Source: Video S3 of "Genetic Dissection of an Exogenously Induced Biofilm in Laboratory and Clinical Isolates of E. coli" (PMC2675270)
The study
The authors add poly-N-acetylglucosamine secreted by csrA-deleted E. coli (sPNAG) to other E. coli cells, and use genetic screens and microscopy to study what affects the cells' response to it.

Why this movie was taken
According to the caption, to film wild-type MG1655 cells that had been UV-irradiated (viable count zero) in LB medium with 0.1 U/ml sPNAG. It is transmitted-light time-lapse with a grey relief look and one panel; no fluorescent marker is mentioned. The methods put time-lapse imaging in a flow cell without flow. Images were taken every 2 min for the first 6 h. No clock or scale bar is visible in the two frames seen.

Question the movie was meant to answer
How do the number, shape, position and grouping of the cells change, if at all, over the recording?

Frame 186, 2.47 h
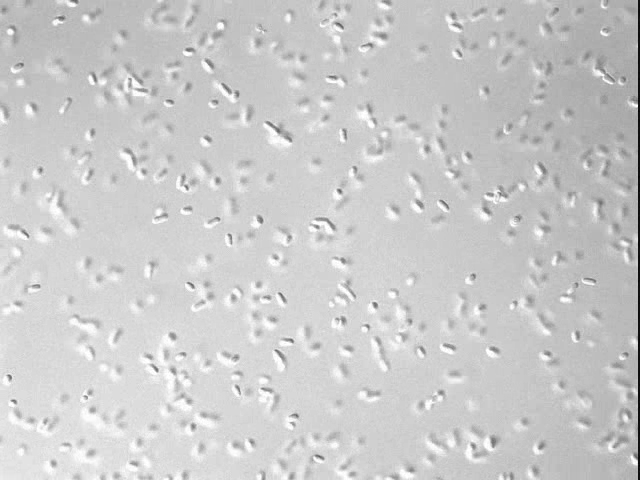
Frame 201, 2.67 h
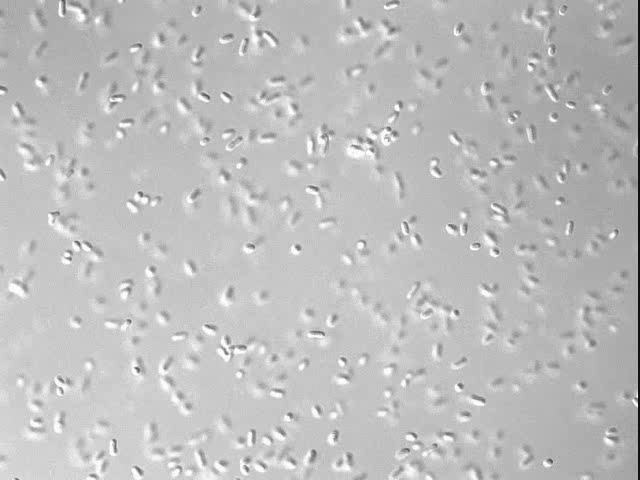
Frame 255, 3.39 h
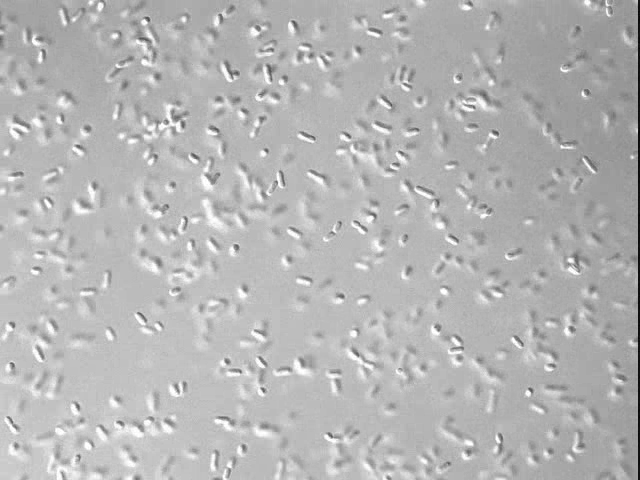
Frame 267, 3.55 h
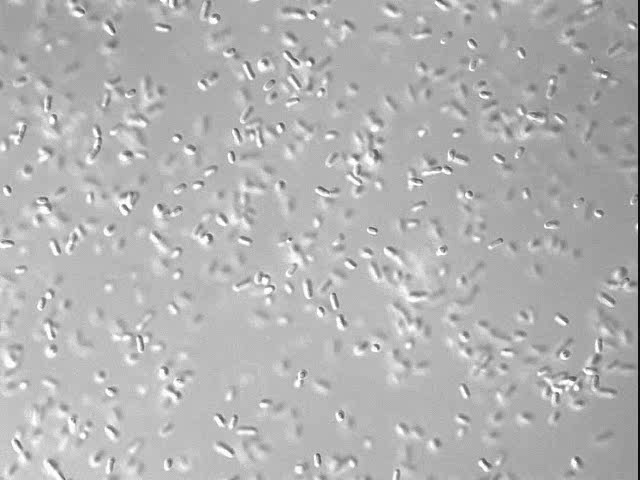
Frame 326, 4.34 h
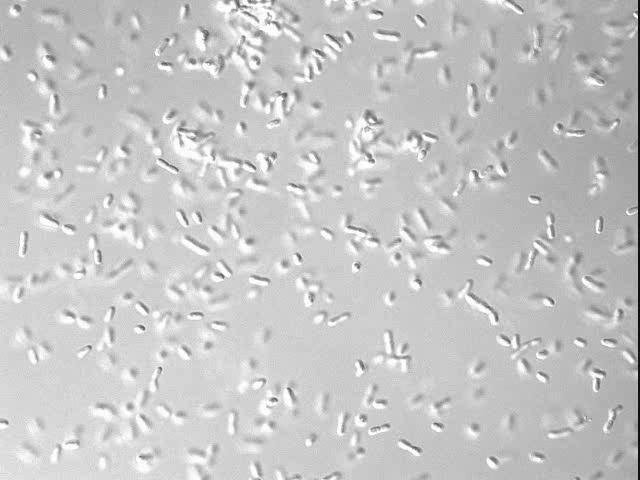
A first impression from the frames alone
One aggregate keeps its place for more than two and a half hours while its outline changes and its neighbours are exchanged. Seen: a group recurs within a few cell lengths of one spot in nearly every sheet image from about 2.67 h to 5.14 h. A loose gathering may already be there at 2.39 h. Free rods never persist between images. The clump is by turns loose, dense, open and wedge-shaped, with no clear net growth. Inference: a flexible aggregate is held at one point, perhaps by one or a few founder cells, an appendage or a surface defect, and loses members about as fast as it gains them. Retained division in growing cells should have enlarged it, so the lack of growth suggests shedding or exchange. The notes report the tethering but not this apparent balance. The group is doubtful at 3.39 h, so one continuous clump is not proven.

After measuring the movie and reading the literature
A stuck bacterial clump stays put, then vanishes
In one film of E. coli in which most cells drift freely, one clump forms where something had become fixed about half an hour earlier, keeps its place for about two and a half hours and is gone by the next image; the film is too sparse to show whether the clump swaps members.

What cannot be shown comes first: whether the clump swaps members. The file holds only 85 different images, about four minutes apart, and the clump matches itself in the next image no better than random patches do. A clump of fixed membership that pivots and changes focus would look the same.

That the clump keeps its place is sound, for 1 clump in 1 movie. Its spot is among the most textured of the field in 37 of 38 images from f196 to f386, and the 42-image average peaks there at 2.8 times the field mean, against at most 1.6 after shuffling. The weakest stretch is 3.3-3.5 h, so two successive clumps remain possible.

Two points of the first reading need correcting. Some cells do persist: 12 fixed objects by 1.4-2.0 h and 18 by 2.0-2.6 h, where chance gives about one or fewer. And the clump first grows, from about 4 to 8-10 cell areas, before levelling off; a near-significant decline from 4.0 to 5.2 h speaks against a strict balance. It is gone one image after 5.14 h, just after a brightness step, so a disturbance may have freed it.

The anchor is inferred. At the main spot something is fixed in 10 of 10 images from about 2.0 h, but before that only at chance level (3 of 8), so it may be the clump's first part. A second site is clearer: a rod fixed in 18 of 18 images from 1.3 to 2.6 h later carries a clump until about 4.3 h. Six of 18 fixed objects later show a clump in at least two of four windows, against 2 of 400 random spots, but three of the six are near the bottom edge, 8 of 18 never do, and only the main one does so throughout.

The movie is pixel-identical to the file captioned Video S2, its cells lengthen and most do not stick: probably live cells without sPNAG. There is therefore no replicate. In the AVI cells stick and clumps accrete, but its label is uncertain.

The paper reports fixed, growing microcolonies with sPNAG and no similar activity without it; the figures opened show no such clump. Reversible joining, limited size and later dispersal are known for K-12 aggregates (PMC5056481), and single-cell seeding of microcolonies is known (PMC5856753). What is left is a small exception in one control field. Two-colour cells imaged every second would settle exchange.

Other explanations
(1) Unrelated aggregates passing by: excluded for the main spot, 2.82 against null max 1.58. (2) Repeated frames or stage artefact: excluded as the cause; duplicates were collapsed to 85 images. (3) Surface defect or dust rather than a cell as anchor: about 15%; no object remains in the median after 5.2 h, but a featureless defect would not show. (4) Constant membership, with pivoting and focus change only: about 30%, not excluded. (5) Clonal growth with daughters shed: not excluded, not tested. (6) Two successive clumps at one anchor, split at 3.3-3.5 h: about 20%; the signal dips there. (7) Loss caused by a disturbance: possible; brightness steps one image earlier.

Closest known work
Nearest: PMC5056481 (passages opened), K-12 W3110 autoaggregation by Ag43 and motility; aggregates 'highly dynamic in their size', cells keep leaving and joining, and they later disperse. Same: limited size, reversible clumping, loss. Differs: denser cultures in channels, no fixed anchor point described in what I read. PMC5856753 (passages opened): E. coli microcolonies seeded by single adhering cells; neighbours can detach cells. Same: anchored founder. Differs: monolayer growth. PMC5491521 (listing only, not opened): single bacteria held on glass by several reversible tethers. Source PMC2675270 (passages opened): fixed microcolonies accrete and grow with sPNAG. Left as new: only that one, perhaps two, such clumps kept a fixed place in a field that is probably the no-sPNAG control.

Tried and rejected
Direct segmentation of the clump merged with neighbours (areas 1,400-56,000 px), so its area and centroid were discarded. Matching members between images gave no persistence above random. The first random-spot null could overlap the two clumps and its maximum reached 8.3; redone without them with 400 spots. An old founder at the main spot was looked for and not found before about 2.0 h. Early bottom-edge hot spots are other fixed objects. s023.wmv failed as a control because it is the same movie. Searches on daughter release and MG1655 disaggregation gave nothing closer.

